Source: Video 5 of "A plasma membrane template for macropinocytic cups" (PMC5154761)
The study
Macropinocytosis is the uptake of fluid into large vesicles, by way of cup-shaped extensions of the plasma membrane that are extended by actin polymerisation (also called circular ruffles). The authors image Dictyostelium amoebae in 3D to follow these cups over time and to map actin regulators and signalling molecules in them.

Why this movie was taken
It is part of the basic description of the life history of macropinocytic cups. It shows a vegetative (growing) cell of the axenic laboratory strain Ax2, with no treatment stated. The single greyscale marker is LimE-dCoil, a red fluorescent reporter of F-actin; brighter means more F-actin. Images are deconvolved lattice light sheet stacks shown as maximum intensity projections, so structures at different depths overlap. The same cell is shown from two perpendicular angles: top view above, side view below. The printed clock (min:sec) runs from 00:00 to 04:07 over 101 frames, about 2.5 s per frame if evenly spaced. No scale bar is visible in the frames supplied.

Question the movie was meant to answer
How do the shape and F-actin of a macropinocytic cup, including its rim, change over time, and what becomes of the cup?

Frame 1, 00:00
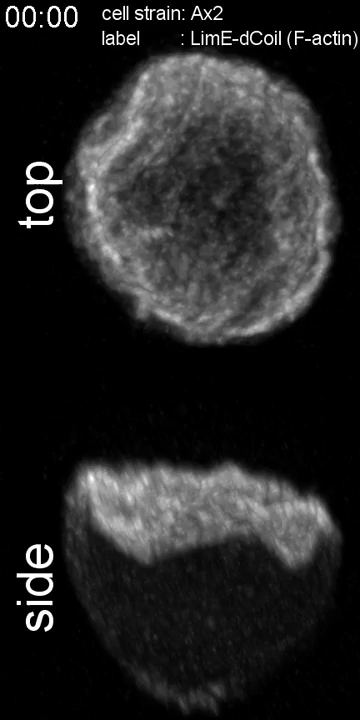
This Ax2 amoeba feeds by drinking: axenic strains take up so much medium by macropinocytosis that they can grow in liquid broth. To do this, the cell raises a ring of plasma membrane around a patch of its surface, actin polymerisation drives the wall outward, and the lip eventually narrows and seals, leaving a fluid-filled macropinosome inside. From other work, the patch is marked by active Ras and PIP3, with the SCAR/WAVE complex and Arp2/3 thought to drive actin assembly at its edge. None of these is labelled here; LimE-dCoil reports only F-actin, so the movie can show how the cup's actin scaffold and rim change and whether the cup closes.

At the start the cell already carries a very large, open cup that occupies nearly its whole upper face. From above, F-actin is concentrated in an uneven ring around a dimmer interior; from the side, it forms a thick lining that dips into the cell in two places, so the floor is probably uneven, perhaps with two basins. The rest of the cortex is faint apart from small tufts at the lower pole, so polymerised actin is heavily committed to the cup. How the cup formed precedes the recording.

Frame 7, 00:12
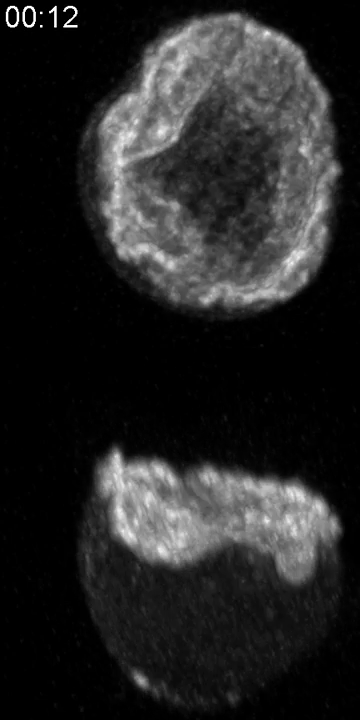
The cup is beginning to narrow, and it does so unevenly. Over 12 seconds its walls lean and fold inward, most strongly along one side, where a sharp F-actin-rich ridge now juts over the dim interior and turns the rounded opening into an angular one. Beside this stretch the rim has drawn in from the cell's edge, exposing faint cortex outside it. Actin polymerisation at the lip is probably pushing the wall inward. In Dictyostelium, SCAR/WAVE stays at the lip while cups close, whereas myosin II is not detected in them and blocking it does not stop macropinocytosis (PMC7614961), so contraction is the less likely drive. Buckling of the wall could also make a ridge, and LimE-dCoil cannot tell them apart. Part of the brightening there may come from folded walls overlapping in projection.

The side view strengthens the two-basin reading: the floor between the basins becomes a clearer arch, while one basin deepens into a narrow, actin-coated pocket. That pocket could become a separate macropinosome, but it still joins the cup. At the opposite edge the lip grows a short upward projection, so the rim is extending locally even as the cup narrows. The mouth remains open.

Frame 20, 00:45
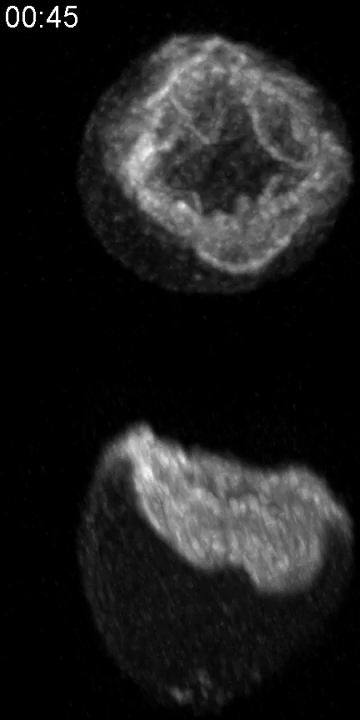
The cup is contracting sideways as one unit while keeping its depth in the cell. From above, its F-actin outline shrinks by roughly 30% between 00:12 and 00:45, and its outer margin pulls away from one flank, most clearly after 00:35, leaving a broad strip of F-actin-poor cortex. In the side view, the wall on that flank now slopes inward, with dim cytoplasm between it and the cell surface. The average depth of the floor hardly changes, while the lip above the sloping wall edges upward. The F-actin coat thus stays with the cup as it shrinks instead of spreading over the newly exposed cortex.

The walls fold in at several places, so that by 00:35 thin, F-actin-rich folds give the interior a star shape; by 00:45 the dim central space is much smaller. The perimeter may shrink faster than wall membrane is lost, forcing it into pleats, but several stretches of lip driven inward by actin would look similar. Other work infers that cup membrane is under tension (PMC7614961), which argues against much slack.

The narrow pocket did not pinch off: it broadened into the floor as the arch flattened, so a separate macropinosome from it now looks unlikely. Closure is not yet visible.

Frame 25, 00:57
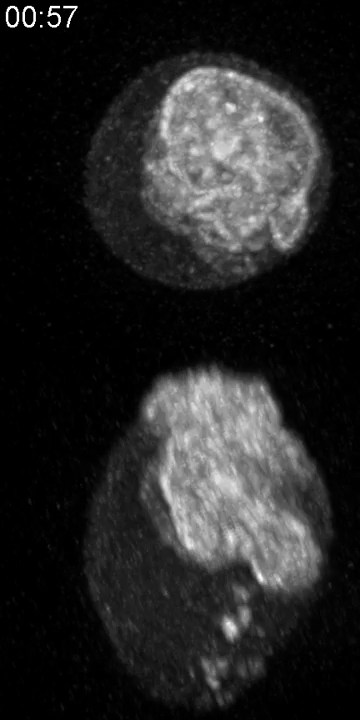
The cup's lip now rises and converges, all but closing the mouth within about 12 seconds. From above, the dim opening shrinks to a small central hole by 00:55, and F-actin covers it at 00:57. From the side, the lip climbs into a blunt, F-actin-rich collar while the floor stays at nearly the same depth, so the wall becomes more than half as tall again, mainly by extending outward. Actin polymerisation probably drives the lip up and inward: in other Dictyostelium cups SCAR/WAVE stays at the lip throughout closure, and a myosin II purse-string is not supported (PMC7614961). Overlapping walls can hide a narrow channel in projection, and F-actin does not report membrane fusion, so sealing remains unproven.

The cell narrows and lengthens as the lip rises. The floor is still notched between two lobes, so the earlier flattening did not merge the basins fully. Small F-actin-rich spots appear beneath this notch from 00:50 and lie progressively deeper. Those that can be matched in the top view sit at the cell margin, so they are probably successive sites of cortical actin assembly on the flank, not vesicles leaving the cup.

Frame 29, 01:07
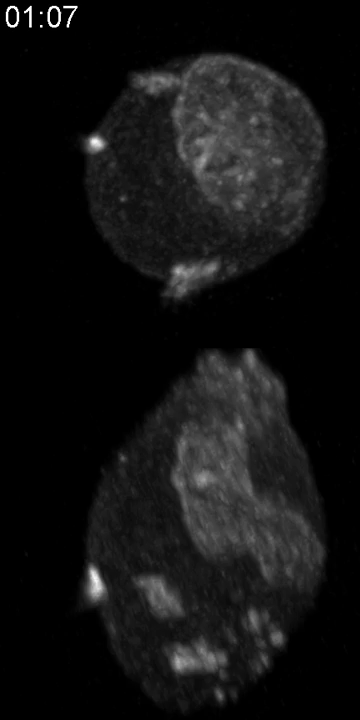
The cup is passing from construction to dismantling: it now resembles an internal, actin-coated compartment, and its coat is thinning. From above, the coat falls from about five times the brightness of the nearby cytoplasm at 00:57 to about three times at 01:07, so it is losing F-actin relative to the rest of the cell. In the side view, the collar tapers and the two-lobed body below gains a distinct upper shoulder, with cytoplasm wedging in along one flank. The mouth has probably sealed, since other macropinosomes keep their actin coat for only some seconds after closure (PMC7616836). The apex reaches the edge of the imaged volume, though, so a remaining channel could be missed.

Meanwhile the cell starts larger F-actin patches from about 01:00, and by 01:07 they jut from its margin well below the old mouth. Matching the two views places them at the surface, where the smaller spots were already appearing before the coat began to fade. Monomers released from the coat may help supply their growth.

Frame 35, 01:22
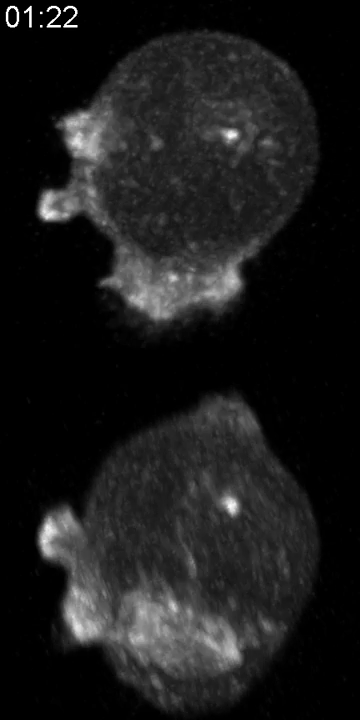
The cell has finished stripping F-actin from the old cup and has committed it to new projections. The coat fades across its whole surface at once, from about three times the cytoplasm at 01:07 to nearly its level at 01:22, its margin still traceable at 01:15 but almost gone by 01:20, which suggests distributed disassembly. The old collar also subsides into a blunt apex, now inside the imaged volume with no opening visible. This strengthens the case for closure, although the macropinosome's membrane is unlabelled and can no longer be followed.

On one flank, a row of separate F-actin spots appears by 01:10. One end of the row broadens into a projection with a small hollow at 01:15; the other lengthens into a stalk whose tip also becomes hollow by about 01:22. On the neighbouring flank, a patch broadens into a ruffle with raised ends. The hollow ones are probably young cups. A horseshoe-shaped structure near the lower pole peaks around 01:12 and fades by 01:20, as does a patch beside the old cup, so not every assembly site persists.

A new spot at 01:20–01:22 lies well inside the cell in both views. It may be actin assembling on the internalised vesicle, perhaps through WASH, but this is a guess.

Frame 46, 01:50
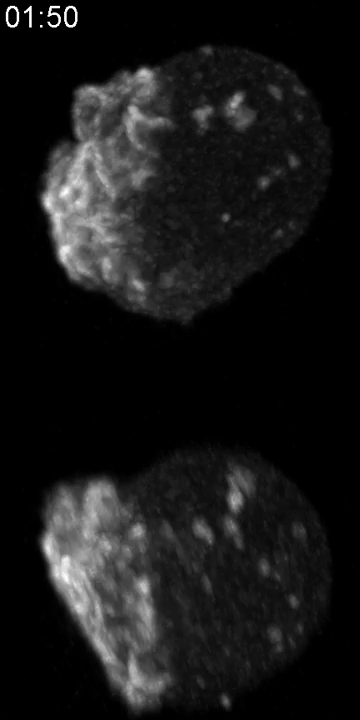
The cell consolidates its scattered actin assembly into one broad domain and becomes strongly polarised. The flank structures enlarge first. By 01:37 one is a clear F-actin ring around a dimmer interior, supporting a young cup, and its neighbour outlines a separate hollow.

Meanwhile the nearby ruffle loses F-actin from its far end while staying strong beside the cups. The gaps fill from about 01:40, and by 01:50 the ring is broken into ridges within a continuous folded cap. Neighbouring signalling patches may have merged: cups are known to split and fuse in this organism (PMC7616836), and axenic strains lack the Ras inhibitor NF1, whose loss raises Ras activity at uptake sites and makes macropinosomes outsized (PMC4374526). No new cup visibly closes.

The old apex has rounded away. The first internal spot is gone by 01:30, but new ones follow. The cluster at 01:40–01:42 maps near the surface in both views and is probably cortical, perhaps clathrin-linked. From 01:42, however, spots of matching brightness in the two views lie deep inside the cell, so some actin is probably assembling on internal vesicles. Whether these include the old macropinosome cannot be told without a membrane marker.

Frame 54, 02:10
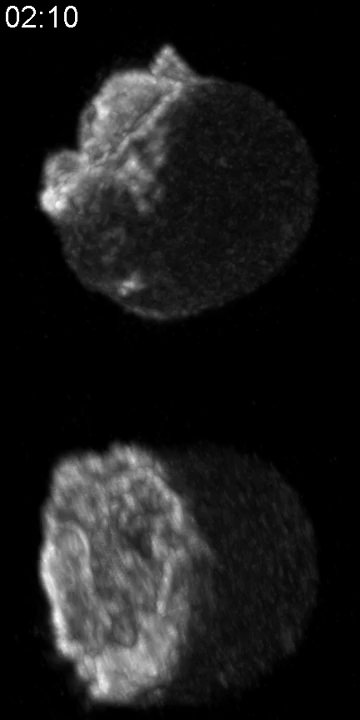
The cell turns its folded cap into one much larger cup-like territory. In the side view, the F-actin domain spreads from about a third to about half of the face, and by 02:02 a thick, lumpy rim surrounds a dimmer, textured interior. This supports the idea that neighbouring patches merged, although the mouth faces obliquely and overlapping walls obscure its depth.

The domain also shifts around the cell. In the top view, one end breaks into a ridge and a dim hollow at 01:57, and by 02:07 little F-actin remains there beyond a shrinking tuft. A small cup may have closed there, but simple disassembly fits equally well. At the other end, a narrow spike in the top view lines up with a thin stripe in the side view, so it is really a sheet-like ruffle seen edge-on. By 02:10 a curved inner lip also stands out.

F-actin spots away from the cup, some still deep inside the cell until about 02:00, fade by about 02:02. Their short life fits brief bursts of assembly on cortex and on internal vesicles alike; competition with the cup for actin or Arp2/3 may contribute to the loss.

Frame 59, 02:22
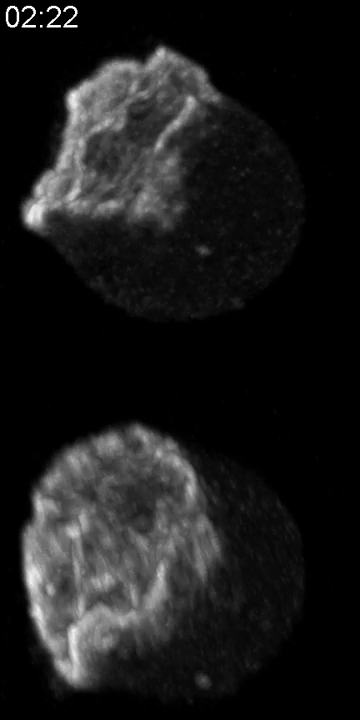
The cell is shaping its merged F-actin territory into a more clearly defined, compartmented cup. From above, hollows open inside the cap from 02:15 and persist between F-actin-rich ridges. In the side view, a dim basin enlarges in the upper half while the rim rounds up and extends past the cell's former outline. The narrow spike broadens and joins the cap, supporting its identity as a sheet-like ruffle. The curved inner lip straightens into one of several ridges crossing the interior; these may be floor folds or remnants of walls between merged patches.

Growth is lopsided. The upper rim advances, while the lower border sharpens into a ridge that moves inward, leaving F-actin-poor cortex behind. Local assembly and disassembly probably move this boundary, though wall folding could contribute. A bright corner of the rim also projects outward, giving the cell a tapered outline. The mouth shows no closure. Brief spots reappear away from the cup; the one at 02:20–02:22 maps near the lower cortex, so the large cup does not suppress them entirely.

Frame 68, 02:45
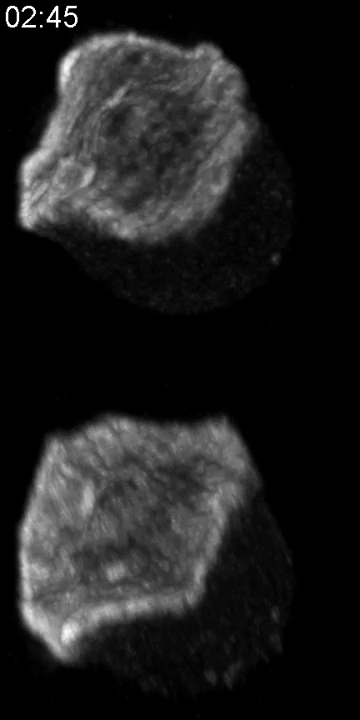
The cell resolves its compartmented territory into one broad open cup. The ridges crossing it recede toward the walls or flatten, and by 02:42 a single dim, finely textured floor is bounded by a thick, F-actin-rich wall. This supports reading the ridges as transient folds or leftover walls between merged patches.

The border facing the bare cortex reverses its earlier retreat. Its diffuse fringe fades by about 02:30; the rim then sharpens and sweeps over the cell body, fastest from 02:32 to 02:42. From above, the cup's outline grows by about half between 02:25 and 02:45. Underneath, the signalling patch is probably spreading with Arp2/3-driven assembly at its edge, as PIP3 domains do in other growing cups (PMC7614961), though unfolding pleats could also supply reach. The exposed F-actin-poor body seen from above falls to about half as the rim advances over it.

Near the pointed corner, an inner ridge bulges and by 02:42 outlines a small oval in both views, perhaps a side pocket or rolled fold; separation is unproven. The main mouth remains open. Brief cortical spots continue away from the cup.

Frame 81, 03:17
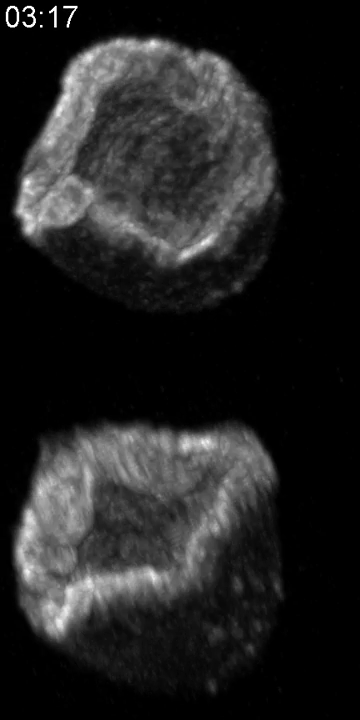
The cell carries its cup from spreading to shaping: the rim first reaches its widest extent, then the walls begin to overhang the floor. Until about 03:02 the lip keeps advancing over the F-actin-poor cortex, reaching one flank and leaving a crescent of bare cell body. Expansion then stalls: the outline grows by a further fifth or so after 02:45 but no more after about 03:02. In other Dictyostelium cups, closure follows when the PIP3 domain stops expanding while actin keeps polymerising at the lip (PMC7614961), so this pause may mark the switch, although no signalling marker shows it here. From 03:07, the side view shows the upper wall bulging inward while the opposite wall folds up, so the visible floor shrinks. By 03:12 a corner of the rim sharpens into a thin F-actin-rich ridge. The floor keeps about half the wall's brightness throughout, so the change so far is one of shape and not of how F-actin is shared between floor and wall.

The oval near the pointed corner persists and rounds up, with a smaller lobe beside it by 03:17. Its persistence favours a bulging fold or side pocket over a fleeting ridge; a separate vesicle remains unproven. The main mouth is still wide open. Cortical spots recur on the bare body, from about 03:00 to 03:17, so small assembly sites coexist with the large cup.

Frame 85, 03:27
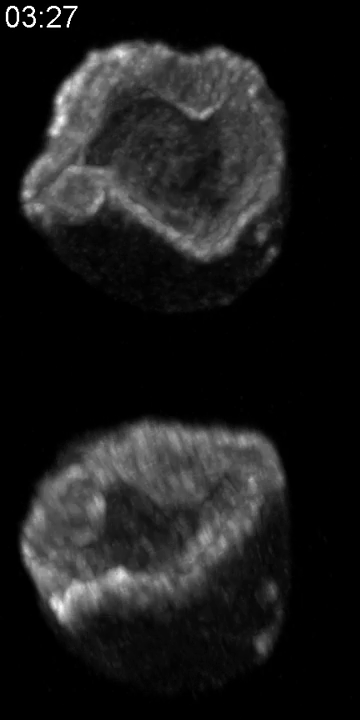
The cup begins to narrow, mainly because one wall folds in over the floor. From above, a blunt bulge at 03:17 becomes a pointed, F-actin-edged fold by 03:22 and then advances slowly. The outer margin behind it becomes notched, which suggests that the whole wall is bending in, not just sending out a lip. Actin pushing at the wall and lip is the likelier drive, given the evidence against myosin II in these cups. The opposite rim sharpens into a continuous F-actin-rich ridge but barely advances. The mouth is still wide open. The floor now dims relative to the walls, from about half their brightness at 03:17 to about two-fifths at 03:27 in both views, so F-actin is probably shifting toward the walls, though thicker overlapping walls would exaggerate this.

The oval near the pointed corner rounds up in both views, showing a rim around a dimmer centre by 03:25, while its smaller neighbour blurs into the wall. A nearly spherical, hollow structure strengthens the side-pocket reading and makes a small macropinosome more plausible, although a narrow connection could be hidden.

On the bare body, scattered cortical spots give way to fewer, larger patches at one flank. They recall the patches that appeared as the first cup lost its coat, but may not grow into projections.

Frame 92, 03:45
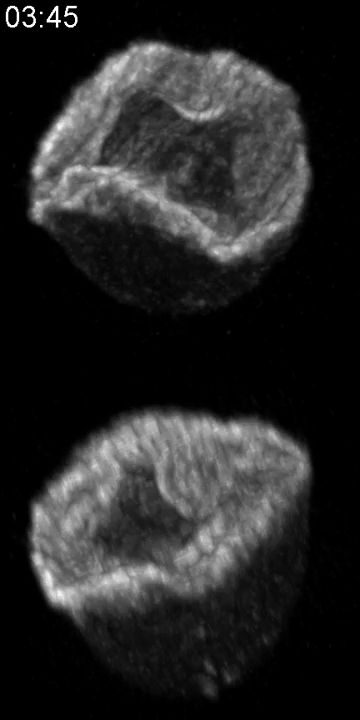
The cell remodels its cup into a narrower-mouthed chamber by collapsing the side structure and bringing the walls further over the floor. The near-spherical oval loses its round outline at 03:32 and becomes a flattened, F-actin-edged compartment. By 03:42 this outline breaks up, and at 03:45 only a small loop remains against the rim in the top view, while the side view no longer separates it from the wall. A bulging fold or open side pocket that is being drawn into the wall fits this better than a macropinosome, although a vesicle that shed its coat cannot be excluded.

The pointed fold on the opposite wall broadens into a rounded, overhanging lip, seen from the side as a sharply edged flap reaching over the floor. The rim beside the bare cortex thickens into a leaning wall. Actin assembly probably supports and extends these walls, with passive folding also possible. The mouth remains open.

The flank patches fade by about 03:37 without becoming projections, and brief new spots appear near the lower pole, which suggests short-lived cortical assembly.

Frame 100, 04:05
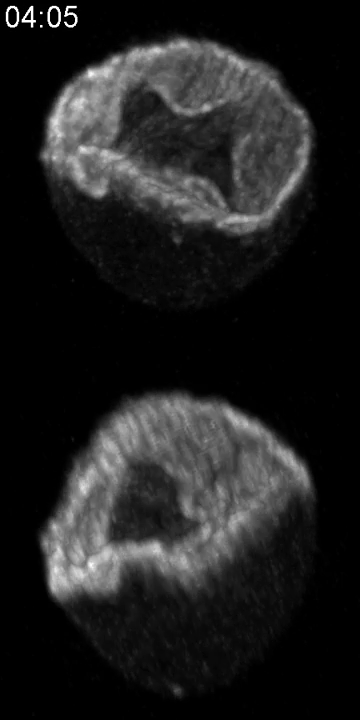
The cell brings its second cup to the stage the first had reached by about 00:35–00:45: several walls fold over the floor while the whole cup draws back from the body. From above, the broad overhanging lip is joined from about 03:55 by a second flap on the adjacent wall, whose inner edge sharpens into a thin F-actin-rich line. A smaller fold rises along the rim beside the bare cortex, leaving an angular, smaller mouth, and the cup's outline shrinks by about a tenth from 03:45. That rim also retreats, exposing more F-actin-poor body, while the side view shows the cup rising as its mouth becomes triangular.

The recurrence suggests that infolding is a regular part of narrowing. A shrinking perimeter with surplus membrane would explain it, but F-actin-rich edges also fit actin-driven lips.

At the old pointed corner, a lobe swells outward over bare cortex from 03:52, continuing in the top view from the small loop left by the collapsed side structure. It may therefore be the same pocket bulging again, but by 04:05 the side view shows a bulge at the rim's lower corner, below the old oval, so a new fold is also possible. Cortical spots near the lower pole largely fade by 04:02. The mouth remains open, so this cup's fate is unresolved.

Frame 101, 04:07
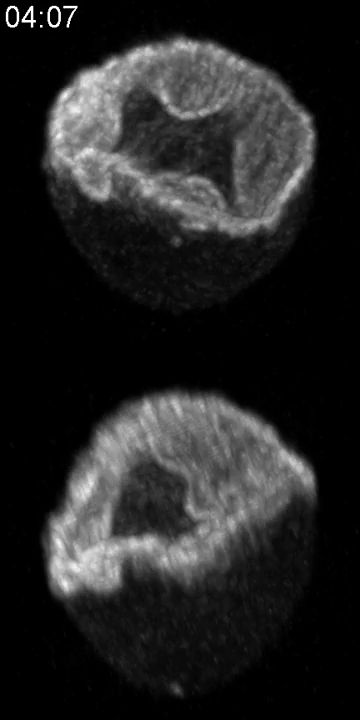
The cup is still narrowing when the recording ends, but only slightly over these two seconds. The broad overhanging lip draws into a rounder tongue and reaches a little further over the floor. In the side view its thin, F-actin-rich edge becomes easier to trace around the mouth. The other folds and the outward lobe at the old corner hold their positions, so the walls are probably being reshaped locally rather than collapsing all at once. Actin assembly along the lip fits this, but slack membrane sliding over the floor would look similar.

The mouth remains open and the wall keeps its strong F-actin coat, with none of the fading that followed the first cup's apparent closure. The two cups therefore show the same inward folding, but only the first is followed to near-certain closure and coat loss. The second may seal, open again or break up; this movie cannot say.

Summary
This Ax2 amoeba drinks by raising an F-actin-rich wall around a patch of its surface and drawing the lip inward; other work places active Ras, PIP3, SCAR/WAVE and Arp2/3 upstream, none labelled here. The first cup, already large and open at 00:00, narrows and folds inward while its floor stays at nearly the same depth (00:12–00:45), its outline from above shrinking by roughly 30%. Its lip then rises into a collar and apparently closes by 00:57. LimE-dCoil on the coat fades from about five times the cytoplasm at 00:57 to nearly its level at 01:22, so the coat is probably disassembling. From about 01:00 the cell enlarges cortical F-actin patches; some fade, while others grow and fill in to form one folded cap by 01:50. Brief F-actin spots meanwhile appear both at the cortex and deep inside the cell (01:20–01:25, 01:42–02:00). The cap becomes a compartmented territory (02:10–02:22), then a single broad cup by 02:42, which stops expanding around 03:02. Its walls fold over the floor from 03:07, the floor dims relative to the walls at 03:20–03:27, a near-spherical side structure collapses to a small loop by 03:45, and the mouth is still open at 04:07.

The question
The movie answers this partly. It shows shape and F-actin well: a cup has an F-actin-rich wall and lip around a dimmer floor (00:00, 02:42), can grow by consolidation of patches (01:37–02:42), and narrows through inward folds and leaning walls (00:12–00:45, 03:07–04:07). Only the first cup's fate is visible: the mouth is covered at 00:57, the coat thins by 01:07 and is nearly gone by 01:20, with no opening visible at 01:22. Closure is therefore very likely, but without a membrane or fluid marker neither sealing nor macropinosome release is proven. The first cup's origin and the second's end lie outside the recording.

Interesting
1. Both cups fold inward while narrowing (00:35, 03:27, 04:07), the second soon after it stops expanding (03:02). Several lip segments may be pushed in independently by actin, or the perimeter may shrink faster than membrane is removed. Other work favours continued polymerisation at the lip of a stalled cup and membrane under tension, with no myosin II detected there (PMC7614961). The recurrence is clear, the cause uncertain. Imaging membrane, SCAR/WAVE and PIP3 together during infolding would show whether each fold carries its own zone of assembly.

2. Large F-actin patches grow as the old coat fades (01:00–01:22). Cups may compete for actin or Arp2/3, or closure may release an inhibitory signal. Small cortical spots were already appearing from 00:50, before the mouth was covered, so closure may favour their growth without starting them. The timing is suggestive, but this is one event. Measuring total F-actin across many closures, and inhibiting Arp2/3 acutely, would test competition.

3. The second cup appears to arise by merging, with internal ridges disappearing by 02:42. Cups are known to fuse in this organism (PMC7616836), and loss of the Ras inhibitor NF1 in axenic strains, which makes macropinosomes outsized (PMC4374526), may permit such large territories. I am fairly confident of F-actin consolidation, less so of signalling-patch fusion. Imaging Ras and PIP3 reporters with LimE-dCoil, in Ax2 and NF1-restored cells, would test this.

